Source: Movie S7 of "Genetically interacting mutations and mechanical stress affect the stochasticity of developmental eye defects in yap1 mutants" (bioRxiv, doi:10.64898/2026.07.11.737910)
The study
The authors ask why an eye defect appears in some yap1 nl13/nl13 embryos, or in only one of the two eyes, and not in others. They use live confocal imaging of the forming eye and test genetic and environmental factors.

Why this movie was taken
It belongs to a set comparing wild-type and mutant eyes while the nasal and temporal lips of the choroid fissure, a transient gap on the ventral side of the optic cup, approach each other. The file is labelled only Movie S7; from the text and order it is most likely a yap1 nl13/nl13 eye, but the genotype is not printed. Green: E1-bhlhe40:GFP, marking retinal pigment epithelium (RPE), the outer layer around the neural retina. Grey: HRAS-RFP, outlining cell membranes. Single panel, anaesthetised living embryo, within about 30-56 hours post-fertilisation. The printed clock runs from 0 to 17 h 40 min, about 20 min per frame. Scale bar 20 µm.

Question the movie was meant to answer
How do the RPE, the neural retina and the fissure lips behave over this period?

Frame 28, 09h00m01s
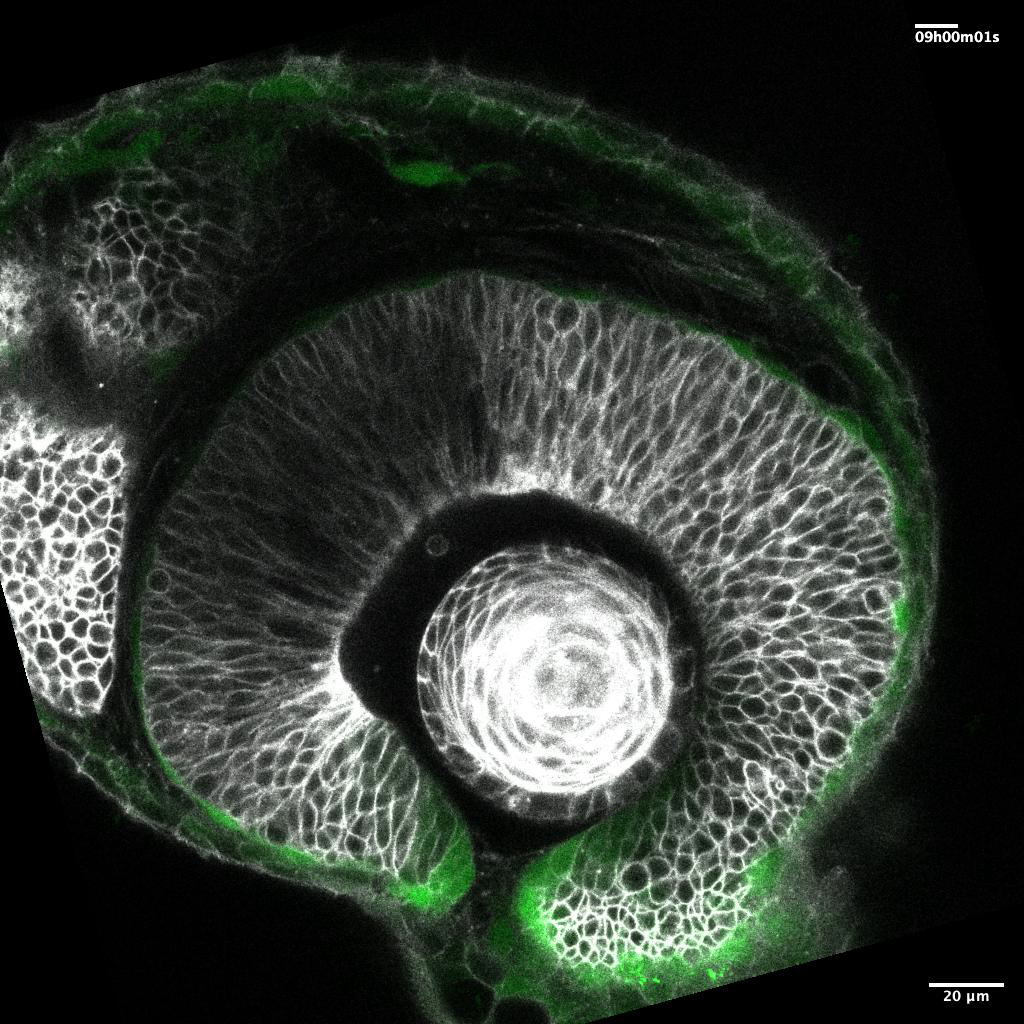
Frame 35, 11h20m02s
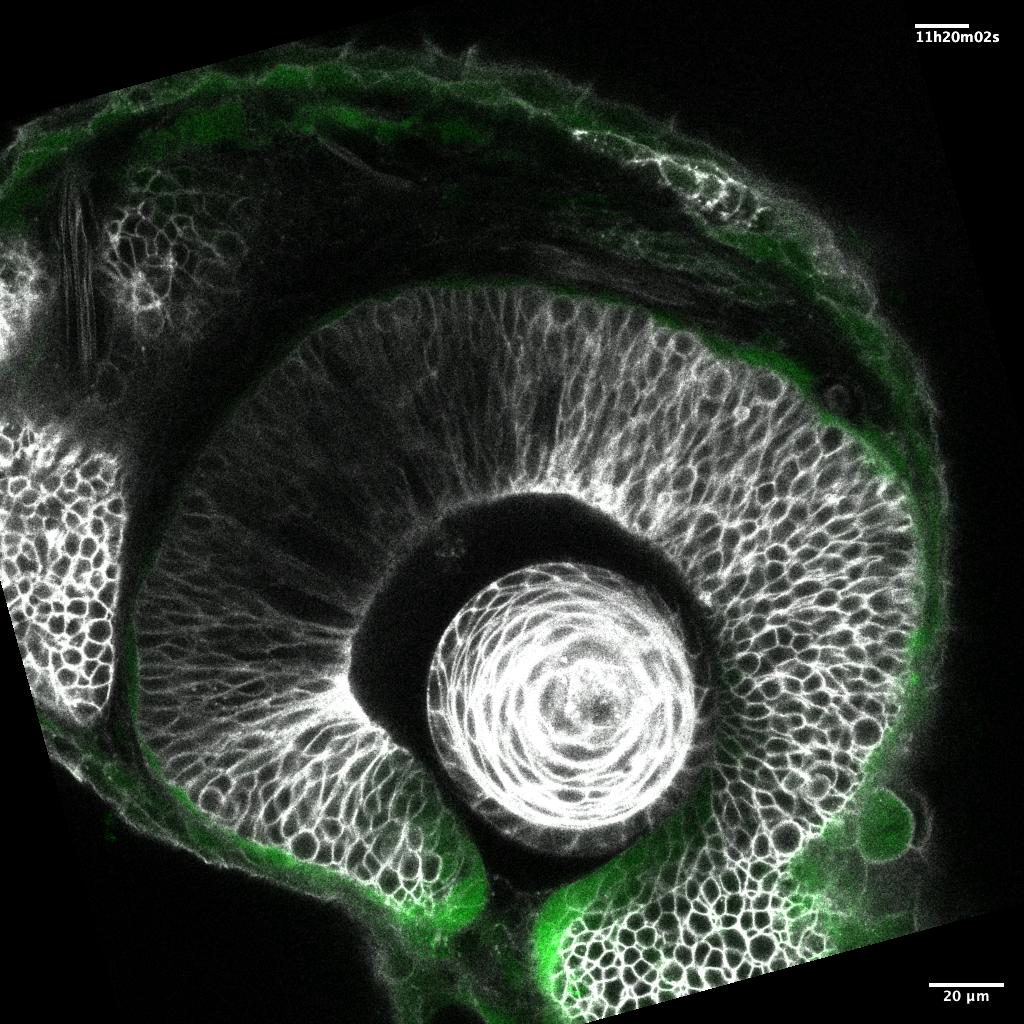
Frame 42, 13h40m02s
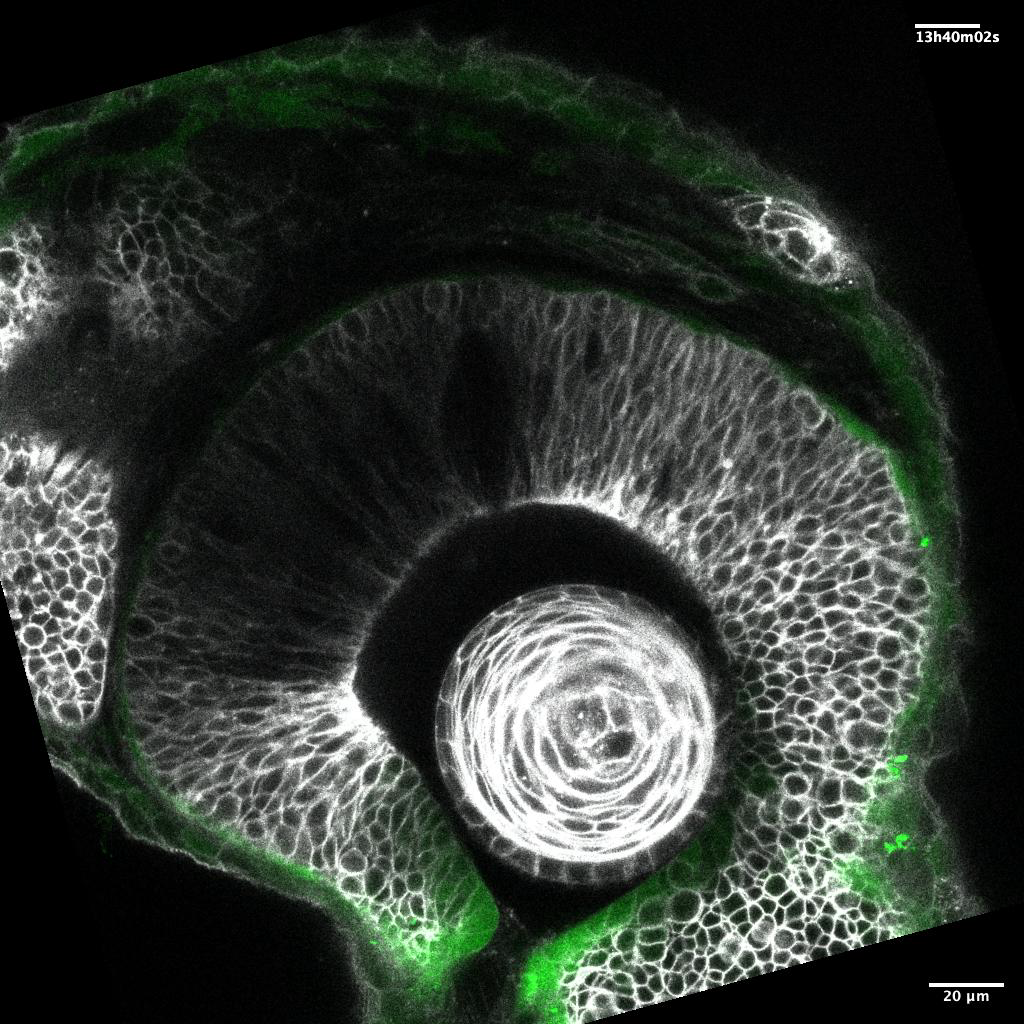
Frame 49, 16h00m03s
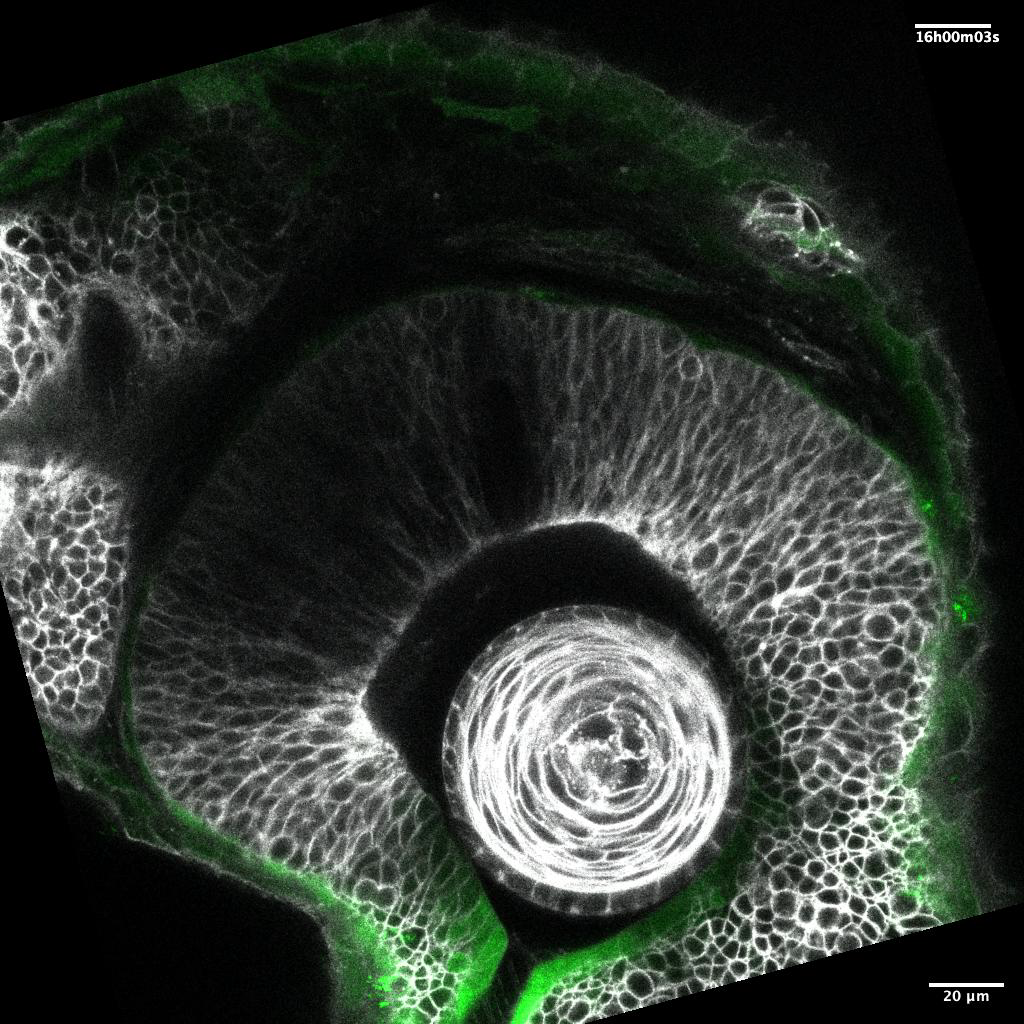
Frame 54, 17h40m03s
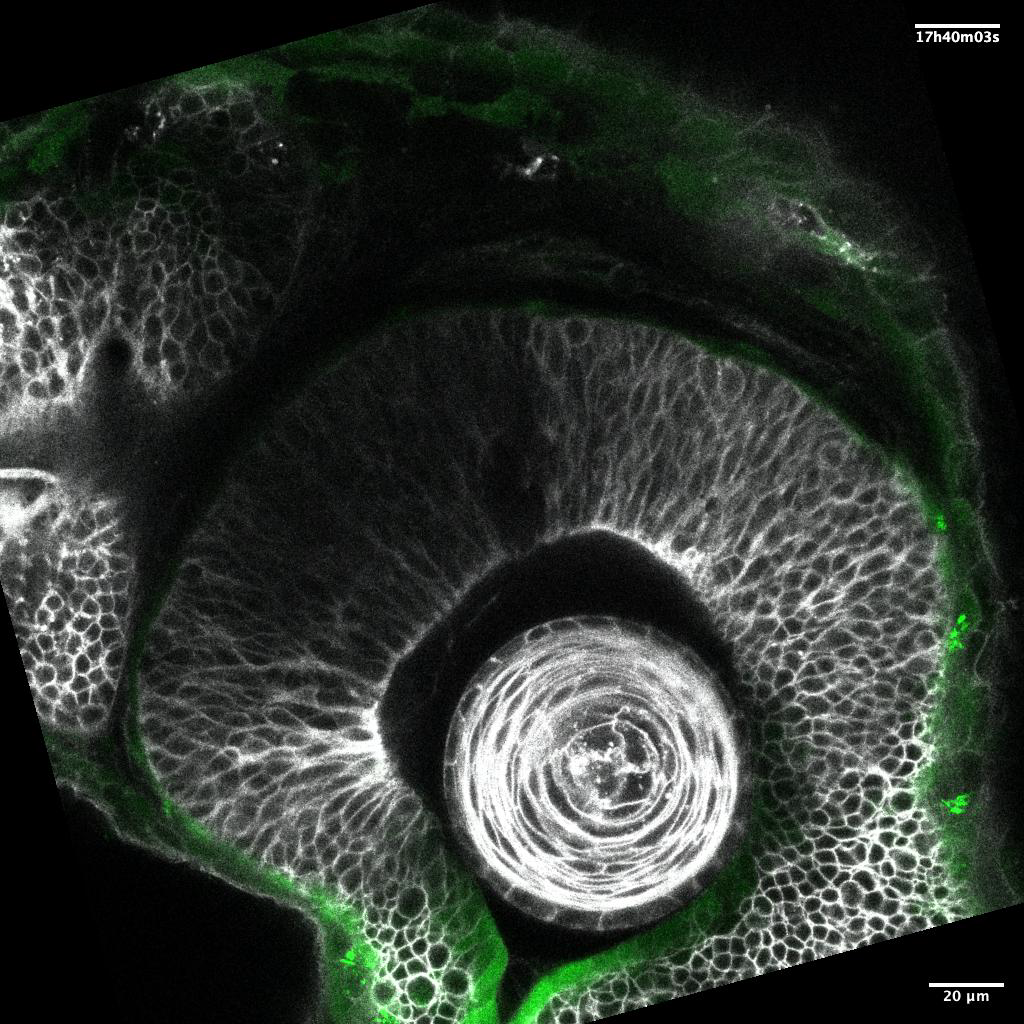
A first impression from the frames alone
Lip approach resumes although the bulge and irregular RPE persist. The gap is largest near 11 h 20 min and then shrinks until the lips almost touch, while the far lip remains displaced and the RPE on its flank is still irregular. The defects therefore do not simply block approach. A delayed recovery of this kind could help explain why only some mutant eyes end with a defect: the outcome may depend on whether a delayed eye realigns in time. The ventral, outer end nears contact while the lens side stays open as a wedge. The sequence is seen in one plane; the link to variable penetrance is inference.

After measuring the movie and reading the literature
Eye gap narrows late as second lip bulges
In two mutant zebrafish eyes whose lower rim had bulged out on one side, the gap in the eye narrowed hours later while the other side also appeared to bulge; whether this is true closing, crowding by the bulge or a shifting optical section is not settled.

The choroid fissure closes when its nasal and temporal lips meet and fuse. In the source paper 4 of 7 imaged yap1 nl13/nl13 eyes rupture ventrally at that stage. The first reader saw the gap in Movie S7 shrink again late and suggested a delayed recovery.

What decides between explanations is mostly missing: there are no stacks, vessel or laminin marker, or later outcome. One test I could run went against my own first reading. Nasal retina-like area follows the gap in raw data (rho -0.76), but not in S7 after removing the shared time trend (-0.09, p=0.66), weakly in S6 (-0.41, p=0.03), and in neither eye frame to frame; wild-type area also rises. So I do not claim that the nasal lip causes the narrowing.

The narrowing itself is real in this plane, in 2 of 2 ruptured eyes. In S7 the lip-to-lip gap falls from 14.7 to 8.3 µm, reopens to a 12-14 µm plateau as the temporal lip bulges, then falls from about frame 40 to 2.7 µm. The S6 gap falls from over 20 to about 10 µm and stays open. Wild type S5 also widens slightly, 4.5 to 7.2 µm, before contact, so reopening alone is not mutant-specific. There is no splice or brightness jump, and lens growth is smooth. In S7 the lens side stalls near 10 µm and near-contact is at the picture edge.

What accompanies it, by eye in 2 of 2 eyes, is a late change of the nasal lip. In S7 it extends ventrally from frames 41-42, with mosaic cells below its old RPE line. In S6 the tip elongates at frames 44-47 and a pocket is visible by frame 49. A streaked channel, perhaps a vessel, fills the slot. This fits a second eversion bringing two flanks side by side (about 40%). Resumed approach (25%) is kept alive by a wild-type-like closing rate and a temporal corner moving towards the nasal lip in the lens frame. Slow tilt (25%) would also turn tissue into mosaics.

The first reader's narrow claim, that the bulge does not stop the lips approaching in one plane, stands. Recovery, realignment and a role in penetrance are untested. Approach is also not closure: apposed lips can fail to fuse, and aligned but unfused colobomas are known.

I found no description of this phase in the source paper; Fig. 3C stops near the widest gap and 3B before the S6 nasal pocket. Figs 1, 4, S2 and S4 do not show it. Stacks of the same eyes, vessel and laminin labels, and scoring them at 3-5 days would decide.

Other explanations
1) True resumed approach, about 25%. For: the gap closes at about 2.0 µm/h in S7, like wild type S5 (0.61 µm per 15-min frame, 2.4 µm/h), and the temporal corner moves 7 µm towards the nasal lip in the lens frame while the nasal corner moves 2 µm away. Against: lens-side gap stalls near 10 µm, S6 ends open at about 10 µm, no fusion seen. Realignment is not shown in 0 of 2 eyes' favour: the bulges stay. 2) Slow tilt or drift, about 25%. For: ventral retina changes to cross-cut mosaic, new head structures appear, dorsal coherence also varies. Against: smooth lens growth, same order in both eyes. 3) Swelling of the temporal bulge and lens or eye growth alone, about 10%. These may act together. 4) Link to variable penetrance: untested; no later outcome is given for either eye.

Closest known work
Nearest: the source preprint (opened), same eyes and the first rupture. Left as new: late narrowing after rupture in 2 of 2 eyes and the later nasal-lip change. Others, all opened in passages only: PMC13015408 (yap1/wwtr1): retina-like tissue at the fissure edges as a steric block; similar in that retinal tissue sits at the gap, but the live behaviour was left for later work and the allele differs. PMC5826230: lips can be apposed on time and still not fuse when periocular mesenchyme is depleted; so approach is not closure. PMC7215994: hyaloid vein in the slot during fusion; separates wide clefts from aligned but unfused colobomas. PMC12183768 (mouse Shroom3): margins that meet misaligned, fixed tissue. PMC4086958 (aldh7a1 knockdown): delayed approach of edges; no rupture then narrowing in passages read.

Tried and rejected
Area-gap correlation as causal evidence: rejected, lost on detrending in S7, and wild-type area rises too. Lens-frame motion: ambiguous as the lens grows and moves, and it shows the temporal corner moving, not the nasal. Coherence as a tilt test: the dorsal box varies too (0.67 to 0.15 to 0.45 in S7), so it cannot separate eversion from tilt. Facing length: not independent of width. Fixed nasal box in S6 includes normal retina at baseline (265-350 µm2), and the automatic S6 measure is noisy (0.29-0.91). Bridged segmentations at frames 32-33 and 52 disregarded.

